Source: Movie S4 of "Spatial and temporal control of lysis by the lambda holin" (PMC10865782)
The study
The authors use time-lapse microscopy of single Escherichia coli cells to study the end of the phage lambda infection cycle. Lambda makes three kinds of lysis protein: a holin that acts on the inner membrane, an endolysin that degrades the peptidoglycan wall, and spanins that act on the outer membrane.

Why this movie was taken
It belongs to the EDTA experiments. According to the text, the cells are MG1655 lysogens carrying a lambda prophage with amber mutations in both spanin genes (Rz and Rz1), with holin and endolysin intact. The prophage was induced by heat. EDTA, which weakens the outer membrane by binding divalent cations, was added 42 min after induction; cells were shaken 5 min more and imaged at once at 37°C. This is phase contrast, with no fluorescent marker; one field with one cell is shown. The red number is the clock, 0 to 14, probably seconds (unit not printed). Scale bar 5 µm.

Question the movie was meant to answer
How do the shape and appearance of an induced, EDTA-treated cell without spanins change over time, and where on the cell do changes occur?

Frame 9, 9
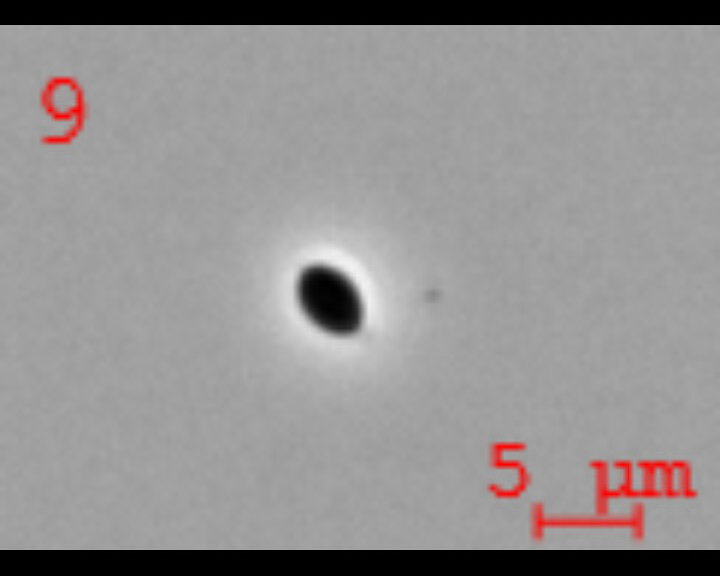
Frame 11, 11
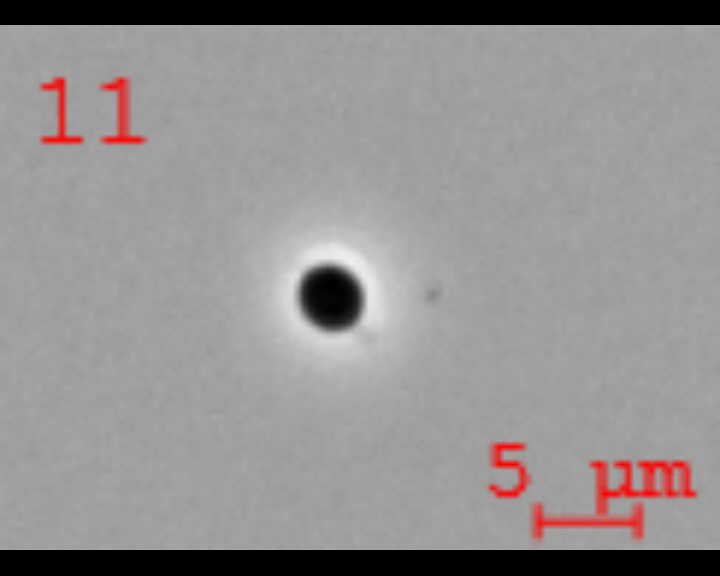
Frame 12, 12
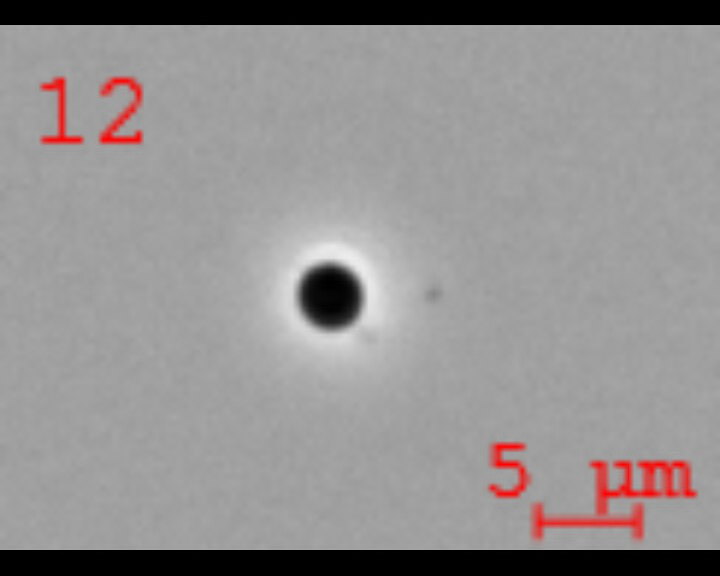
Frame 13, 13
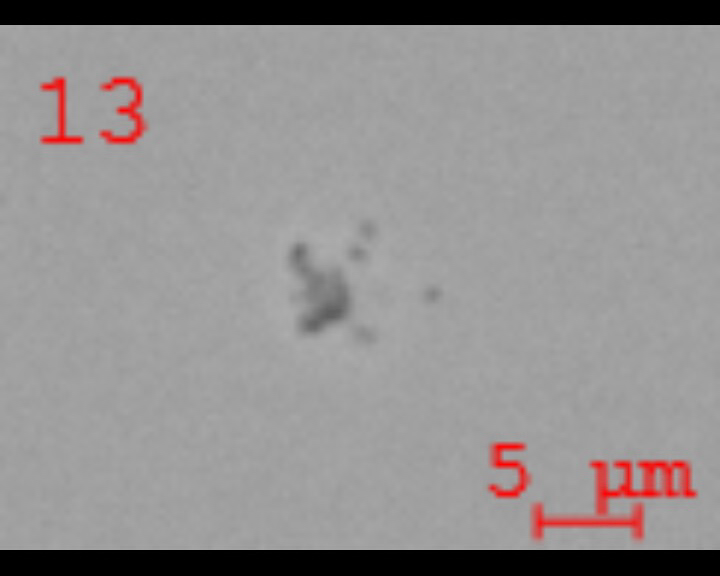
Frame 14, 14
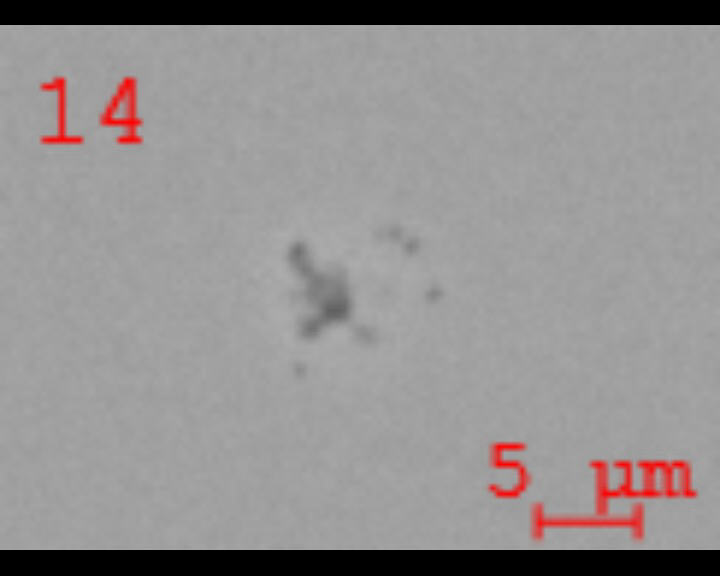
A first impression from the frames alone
A cell lacking both spanins completes lysis explosively, but only after becoming a closed sphere. Seen: the cell is a closed, strongly phase-dark sphere at clock 12 and a pale, ragged ghost at clock 13, with no intermediate fading. Known: lambda spanins normally disrupt the outer membrane, and spanin-defective cells usually stop as closed spheres. Inference: EDTA weakening replaced the spanin step. The route looks mechanical, with an overloaded sphere failing all at once, rather than a slow leak or fusion of the membranes. The burst falls within one frame of near-sphericity, when spare envelope should be running out. That suggests a tension threshold, although one cell cannot exclude EDTA damage that coincidentally finished at that time.

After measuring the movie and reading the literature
EDTA lets a spanin-less cell burst once round
One infected bacterium lacking the phage proteins that break the outer membrane rounded into a dark ball and then burst within about one clock unit after EDTA treatment, an outcome the paper itself reports, pictures and counts (13 of 44 cells rounded before lysing).

What could not be tested comes first: there is one cell, with no matched EDTA-free cell, no magnesium rescue, no change of osmolyte and only one frame per clock unit. Cause and mechanism are therefore inferred.

Lambda normally breaks E. coli in three steps: holin opens the inner membrane, endolysin cuts the wall, and spanins open the outer membrane. Without spanins the cell rounds up and stops as a sphere held by the outer membrane. The first reader noticed that this cell, given EDTA, rounds up and then explodes.

That is seen, in 1 of 1 cell. Aspect ratio falls from 5.7 to 1.06 by clock 12. Total darkness stays flat (390k to 399k) and drops to 106k in the next frame, with the halo lost in the same step. A speck beside the cell and the background do not change, so this is not focus or display. The core is clipped to black, so a minor leak could be hidden.

Two of two spanin-null cells without EDTA also swell to spheres (S1 second clip, 2.5-2.9x; S8, 2.1-2.7x) and are whole when their clips end; the EDTA cell is at 1.9-2.3x before bursting. A swollen sphere is therefore not enough in those cells, and weakening of the outer membrane by EDTA is the likely missing ingredient. The cells come from separate experiments, so this is suggestive only.

The tension-threshold reading is weaker. The cell has nearly used its spare area by clock 10, two to three units before the burst. Against a general rule, 31 of 44 EDTA cells lysed as rods; both EDTA cells in S3 did so, and one lost its contents just as abruptly as a bent rod. The late area rise of about 6% is matched or exceeded by the two intact untreated cells. EDTA damage finishing by chance at that moment remains open.

The finding is already in the paper: 13 of 44 EDTA-treated cells became spherical before lysing, with this movie cited. Figure 3, 'EDTA complements the lysis defect', probably shows this very cell, and Table S1 lists the cells. The principle is known too: spanin-null spheres are fragile, and in shaken cultures spanins are needed only when divalent cations stabilise the outer membrane.

A leftover: the paper says such cells do not deform from the poles, but this one is slightly wider near its ends at clocks 4-7 and shows a faint remnant at one pole. The finding is real, reasonably explained and not new; only the timing rule is open.

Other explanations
1. EDTA damage that accumulated with time and happened to finish as the cell rounded: about 35% for the timing. One cell, no time series; at least 5 min in EDTA before imaging. Cannot be separated here. 2. A weak spot at the old pole, perhaps the nub: about 15%. For: the nub. Against: the ghost has several arms and no single exit site; sampling cannot show where rupture began. 3. Slow leak: under 5%. Darkness is flat to clock 12, and the same kind of measure does detect slow loss in the second S3 cell (994k to 675k by frame 241, then 442k at frame 250). Clipping in the main movie reduces sensitivity. 4. Membrane fusion without spanins, or leaky amber suppression: under 5%. The 2 EDTA-free controls stay intact; there is no membrane marker, so not directly tested. 5. Shear or coverslip confinement: under 10%. Sphere about 3 um across; gap not known. 6. Focus or display artefact: excluded by speck and background.

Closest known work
PMC10865782 (source, opened) is nearest: probably the same cell, same sequence, same cause, with counts. All that is left as new is an untested timing rule. PMC6139136 (opened at passages): spanin knockouts become fragile spheres bounded by intact outer membrane, destroyed by shear in shaken cultures unless millimolar divalent cations stabilise the outer membrane. Same principle; differs in being bulk culture and shear rather than single-cell EDTA. PMC5295617 (opened at passages): non-lysed Mg-stabilised spheres are the terminal phenotype; no EDTA or burst timing in the passages. PMC12819732 (opened at passages): holin plus endolysin gives spheres held by the outer membrane; no EDTA in the passages. PMC10469335 (abstract only): outer membrane is load-bearing. PMC6089221 could not be opened.

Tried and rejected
Late rise in apparent surface area as evidence of stretch: the whole-movie rise depends on threshold (+7% to +27%; +14% to +21%) and intact untreated cells show a similar late rise; rejected. Slow leak before the burst: not seen, though the core is clipped. Focus jump or splice: rejected by steady speck and background. Movies S2 and S9 checked for bursts from spheres, sampled frames only: S2 (secreted endolysin) cells stayed rounded and dark to clock 385, with a transient focus loss near 299; the S9 cell was still a rod at clock 39 and lysed by 44. The automatic readout on the first clip of S1 failed late in the clip and was not used.

